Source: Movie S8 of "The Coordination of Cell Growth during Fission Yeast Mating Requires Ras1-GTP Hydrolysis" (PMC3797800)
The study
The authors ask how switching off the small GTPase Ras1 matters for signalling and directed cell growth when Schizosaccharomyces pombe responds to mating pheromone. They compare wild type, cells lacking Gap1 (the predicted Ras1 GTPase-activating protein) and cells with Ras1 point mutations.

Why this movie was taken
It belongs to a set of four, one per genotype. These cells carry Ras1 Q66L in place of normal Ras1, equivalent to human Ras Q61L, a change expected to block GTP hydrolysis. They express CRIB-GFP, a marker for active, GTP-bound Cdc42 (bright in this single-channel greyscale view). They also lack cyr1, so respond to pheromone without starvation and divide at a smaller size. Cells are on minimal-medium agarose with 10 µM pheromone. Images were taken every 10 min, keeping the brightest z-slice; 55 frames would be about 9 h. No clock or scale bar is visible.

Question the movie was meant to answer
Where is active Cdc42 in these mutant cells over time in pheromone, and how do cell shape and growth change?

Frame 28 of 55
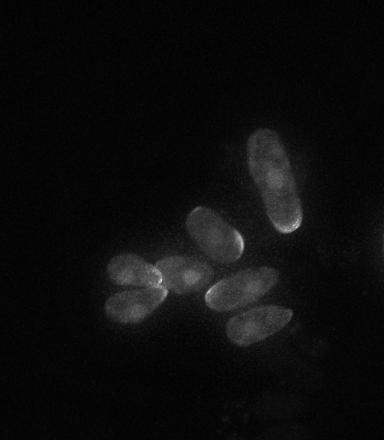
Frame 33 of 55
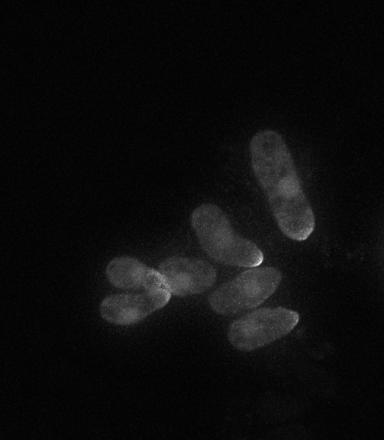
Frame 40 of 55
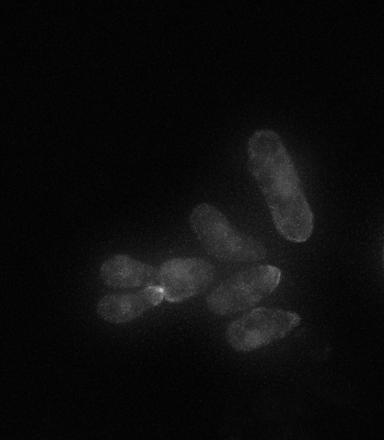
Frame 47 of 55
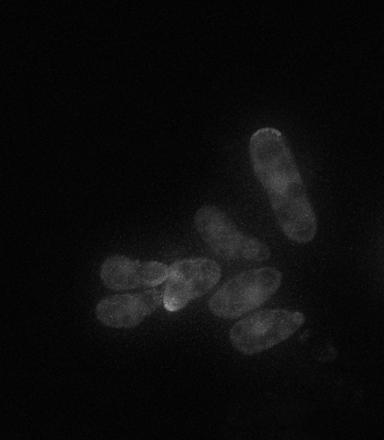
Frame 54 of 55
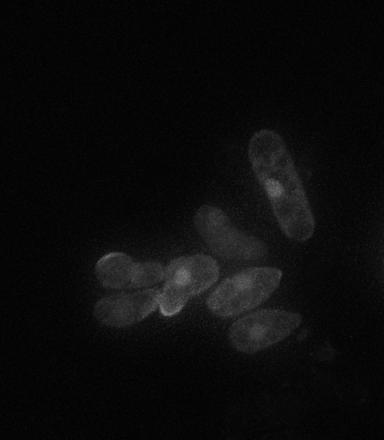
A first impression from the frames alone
The two nuclear signals come back together side by side, perhaps by mating-type nuclear congression inside one cell. The frames show two signals far apart (36), then adjacent near the cell bend with somewhat unequal sizes (38-39), then only a diffuse dim signal (40-41). Pheromone-treated cells are known to move nuclei on microtubules from the spindle pole body, and karyogamy uses pheromone-induced machinery to bring two nuclei together. Inference: sister nuclei left in one cytoplasm may be pulled together by this machinery and could even re-fuse, giving a diploid without a partner. Ordinary recentring of nuclei after failed cytokinesis is a simpler alternative, and the dimming at frame 40 coincides with dimmer signal across the field.

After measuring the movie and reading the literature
Sister nuclei drift back together after failed division
In three pheromone-treated yeast cells, one in each of three mutant movies with overactive Ras1 signalling, the nucleus divided but no complete dividing wall formed, and the two nuclei slid back to lie side by side within 10 to 40 minutes before their fluorescence contrast faded; nuclear fusion was not seen.

First, what could not be tested: there is no microtubule, spindle-pole or envelope marker, no unseptated cell without pheromone and no motor mutant. The movement is seen; its cause is not.

The observation is real and faster than the reader thought. In the bent middle cell one nucleus is visible until frame 34. At frame 35 patches of active Cdc42 sit at the cell equator, and at frame 36 two nuclei lie far apart. One frame later they are side by side: spacing drops from 47.9 to 18.3 px and stays at 18.6 and 18.5 px. No septum band appears at frames 36-39. Earlier divisions in the movie show cortical patches, separated nuclei and then a bright septum.

The event repeats in one cell of each other mutant CRIB movie: 60.1 to 17.9 px over four frames in the gap1 deletion and 60.7 to 16.4 px over five frames in S7, where a one-sided partial septum formed. Thus nuclei met in 3 of 3 cells without a complete septum and in 0 of 3 measured septating cells, whose nuclei recoiled but stopped 35-48 px apart. In wild type 0 of 2 divisions failed, too few to tie the failure to genotype.

I infer that inward motion is normal after mitosis and continues until the nuclei meet when no complete wall intervenes. Microtubule centring and a proposed positioning role of the post-anaphase array are described (PMC10047812). Mating machinery remains possible, since every cell was in pheromone, but nothing here requires it.

Fusion is not supported. Two weak humps stay in place while contrast falls from about 1.8 to 1.4 and then 1.2. Against a purely biological reading of that fading, another cell's nucleus was also weak at frames 40-41 (1.37, 1.42) before recovering to 1.65-1.72. The large round body in S7 from about frame 48 is ambiguous. Fading may mark dying cells, since about 85% of these mutants score dead in pheromone, but these cells were not tested.

The passages read do not mention binucleate cells, and Fig 9 skips the interval. Fig 9 and the movie captions appear to swap G17V and Q66L. What remains new is a small, undescribed set of three cells; the useful lead is why they fail to septate.

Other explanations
1. Pheromone-induced karyogamy machinery pulls the sisters together (first reader). For: pheromone present, close final contact. Against: septating cells show the first part of the recoil; nothing specific to mating is seen. Klp2 could act in either case, so Klp2 dependence alone would not prove it. Untested; about 0.12.
2. Re-fusion into a diploid nucleus: 0 of 3 cells show it directly. For: in S7 one round body of 19-21 px diameter appears at frames 49-53, against 13-17 px for earlier nuclei. Against: main-cell humps persist while fading; the S7 body follows about 11 frames with no clear nuclei, is ring-like and off-centre, exceeds the 1.26x diameter of a simple doubling, and precedes a vesicle-filled cell. About 0.03.
3. Unseparated dumbbell nucleus. Against: 47.9 px spacing at frame 36 and two-body fits. About 0.02.
4. Two overlapping cells, or a septum out of the chosen z-slice. Against: continuous outline, no band at 36-39, repeat in S6. About 0.04.
5. Focus or bleaching explains the fading. Supported at 40-41, where another nucleus was also weak (1.37, 1.42); less so from 42. Local tilt cannot be excluded. About 0.25 for the fading alone.

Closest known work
Nearest opened: PMC10047812 (keyword passages). It describes interphase microtubules centring the nucleus and post-anaphase microtubules proposed to position separated daughter nuclei. Same: why sisters normally stay apart. Differs: vegetative cells, no pheromone or Ras1 mutant. It cites Mana-Capelli et al. 2012 (Klp2 inhibited by the septation network for telophase nuclear positioning), the closest lead, which was searched for but not found or opened.
PMC2213707 (keyword passages): Nuc2 overexpression collapses rings in late anaphase, giving bi- and multinucleate cells. Same: failed septation leaves two nuclei in one cell. Differs: cause; re-approach not described in the passages read.
PMC13108886 (keyword passages): ras1.G17V prolongs Cdc42 activation in mating; no binucleate finding in passages returned.
PMC3673945 (abstract opening only): delayed karyogamy in zygotes; parental nuclei, not sisters.
Left as new: the description of three such cells in pheromone-treated gap1 deletion or ras1 mutant strains; the mechanism is not new on this evidence.

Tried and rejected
Wrong crop in checks discarded for the target. Fixed-position contrast at frame 36 in a check is invalid because nuclei lay on the reference discs. S6 fits at frames 50-52 are unreliable. A second S7 cell with two blobs (frames 27-34) was rejected: no mitosis seen and one blob is a shifting texture. The automatic S5 peak list was not used for spacing. Fluorescence summing to test fusion was not attempted because each frame is one z-slice. The tool-call budget was used up, so Fig 7 and the full text could not be opened in this revision. Searches cover only openly licensed papers.

